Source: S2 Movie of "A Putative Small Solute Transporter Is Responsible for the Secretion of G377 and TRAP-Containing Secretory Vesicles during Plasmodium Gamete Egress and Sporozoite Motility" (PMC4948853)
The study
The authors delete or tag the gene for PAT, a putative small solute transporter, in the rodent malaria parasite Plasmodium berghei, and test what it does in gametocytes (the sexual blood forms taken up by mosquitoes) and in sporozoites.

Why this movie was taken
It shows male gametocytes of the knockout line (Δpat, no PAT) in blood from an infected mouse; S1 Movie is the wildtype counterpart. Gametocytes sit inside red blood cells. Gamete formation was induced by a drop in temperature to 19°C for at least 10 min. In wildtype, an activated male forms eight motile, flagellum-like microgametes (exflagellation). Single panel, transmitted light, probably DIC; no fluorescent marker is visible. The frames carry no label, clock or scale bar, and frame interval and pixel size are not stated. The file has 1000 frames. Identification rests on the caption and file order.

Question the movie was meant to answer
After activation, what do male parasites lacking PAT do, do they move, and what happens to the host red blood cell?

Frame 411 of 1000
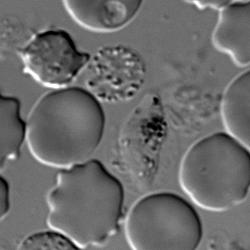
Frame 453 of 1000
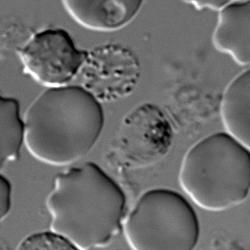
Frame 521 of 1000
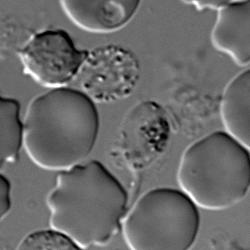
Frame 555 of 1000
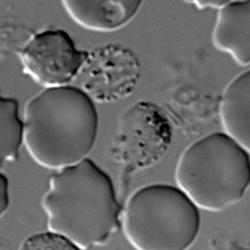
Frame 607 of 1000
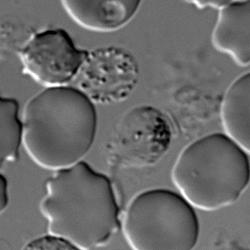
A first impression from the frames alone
The male seems to switch between two beating states: compact body with an extension, or elongated body without one. Frames: while the body is compact and rocking, an extension reaches toward the red-cell contact. Twice, at about 399-435 and again from about 965 to the end, the extension is lost and the whole body becomes a spindle that folds into a V or two lobes. After the first episode the extension returned and the body rounded up. The two shapes look mutually exclusive, and the switch takes only a few distinct frames. Established: each male builds several axonemes in the cytoplasm. Inference: when an axoneme end or bundle sits in the sleeve, its stroke mainly swings the sleeve and rocks the body. When it slips back, the axonemes span the cell and bend it as a unit. Shared membrane area could enforce the exclusion. The second loss is not seen to reverse because the movie ends.

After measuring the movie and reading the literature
Trapped malaria male loses its tail twice
In one film of one male malaria parasite that cannot leave its red blood cell, the thick beating tail at its lower end disappears twice: once a projection pokes out of the opposite end for a short time before the tail returns, and once the cell body spreads into the place where the tail was until the film ends.

Male malaria parasites without PAT build beating flagella but often cannot break out of the red blood cell. The first reader saw one such male alternate between a compact body with a tail and a long body without one.

What fails comes first. Two shape clusters were not found: about a third of ordinary frames are as long as the episodes, although the measure is contaminated. Strict exclusion fails too, since 401 and 437-439 combine a tapering body with a lower extension and 963 is round with none. The axonemes cannot be seen, so the proposed cause is untested.

What holds is the loss of the tail, twice in one cell. In shuffled crops it was absent in 0 of 66 ordinary frames (9 unclear) and present in 0 of 34 episode frames (1 unclear). The other 400 frames held no third sustained loss. Six bystander regions lost no sharpness, so general defocus is unlikely, though a small focal change is not excluded.

The two episodes differ. In the first, a pigment-bearing process stands at the opposite end in all 15 frames from 407 to 435, with texture above every ordinary frame. By 437 it has gone and a bent lower extension is back. The neighbouring granular cell is disturbed then, but its later shift may be gradual and does not prove a push. In the second, pigmented cytoplasm fills the lower gap, the cell folds, and no upper process appears. Reduced jostling of the lower red cell is clear in the first and weak in the second. Only the first is seen to reverse.

The likeliest cause, inferred, is that the axoneme bundle re-seats inside an unruptured envelope and presses elsewhere. Fig 2 supplies the ingredients: flagella inside trapped males, one enlarged flagellum, and a fixed cell with folded-looking tubulin and no obvious sleeve. A passive alternative gained weight from S15 Fig, where a round knockout cell has a red-cell membrane tube to its neighbour with no visible bundle. Deterioration could explain the second episode.

The wildtype movie shows free flagella on a rounded body and cannot test repetition.

The paper reports tadpole-shaped, motile, trapped males; no switching was found in its text passages, Figs 2 and 3, or S14 and S15. The MTRAP mutant is the nearest precedent. What remains is one reversible change of pole in one cell. Live tubulin and membrane labels in many knockout males would decide it.

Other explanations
1. PASSIVE TUBE MECHANICS: a red-cell membrane tube sticks to neighbouring cells, snaps free and re-forms. For: the lower tip usually ends at a red-cell junction, and S15 Fig shows, at 20 min, a round knockout cell with a membrane (Ter119) tube running to a neighbouring cell and no visible flagellar bundle (sex not labelled, and the G377 marker is used for female organelles in this paper). Against: it does not by itself predict a pigment-bearing, moving process at the opposite pole. About 0.2 alone; may contribute to either episode.

2. DETERIORATION or partial membrane breakdown, for episode 2 only. For: it is last, pigment disperses, no return is seen. Against: the cell still folds vigorously; episode 1 reversed. About 0.2 for episode 2.

3. FOCUS: the extension leaves the focal plane. For: 9 of 66 ordinary crops were unclear, and the dark cell's sharpness changes slightly. Against: six bystander regions lose no sharpness, body shape changes in plane, and the upper process is in focus. About 0.05 as a full explanation.

4. CONTINUUM: one writhing bundle gives many shapes, and 'two states' is a reader's grouping. For: overlapping lengths and intermediates. Against: upper-pole texture is cleanly confined to 407-435. Compatible with re-seating; it removes the reported dichotomy.

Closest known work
NEAREST OPENED: PMC5104695, MTRAP knockout P. berghei. Males form motile flagella but stay intracellular, 'beating as a thick bundle of flagella', with movies I could not watch. Same: trapped male, beating bundle. Left as new: one observed reversible loss of the tail with a process at the opposite pole, in one PAT knockout male.

PMC4948853 (source, opened): same cell type; static tadpole shape and motility; no switching found.
PMC5824807 (opened): normal P. berghei egress; a single flagellum leaves through one pore. Differs: membranes rupture.
PMC7349110 (opened): GEP knockout; enclosed males with non-motile flagella; summarises other egress mutants including PPLP2.
PMC6766862 (opened): SUB1; delayed vacuole rupture; no such dynamics in the passages.
PMC8853644 (opened): P. falciparum live tubulin imaging; axonemes coil round the body before exflagellation.
PMC13485598 (opened): microgamete release mutant; nothing matching in the returned passages.
PMC10719364 (abstract only): axonemes coil round the nucleus in opposite directions.
The 2013 PPLP2 paper was not found in the searches and not read.

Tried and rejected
Pigment length and aspect ratio as a two-state test: overlapping and contaminated. Width of structure in the gap: contaminated by red-cell rims. Neighbour displacement as proof of a push: first attempt crashed, edge positions suggest about 7 px, but template tracking after 419 is poor and shows much gradual drift, so I withdrew that claim. Single-cell focus check replaced by seven regions, of which the rod region is not independent of the male. Tip-to-tip length is by eye only.

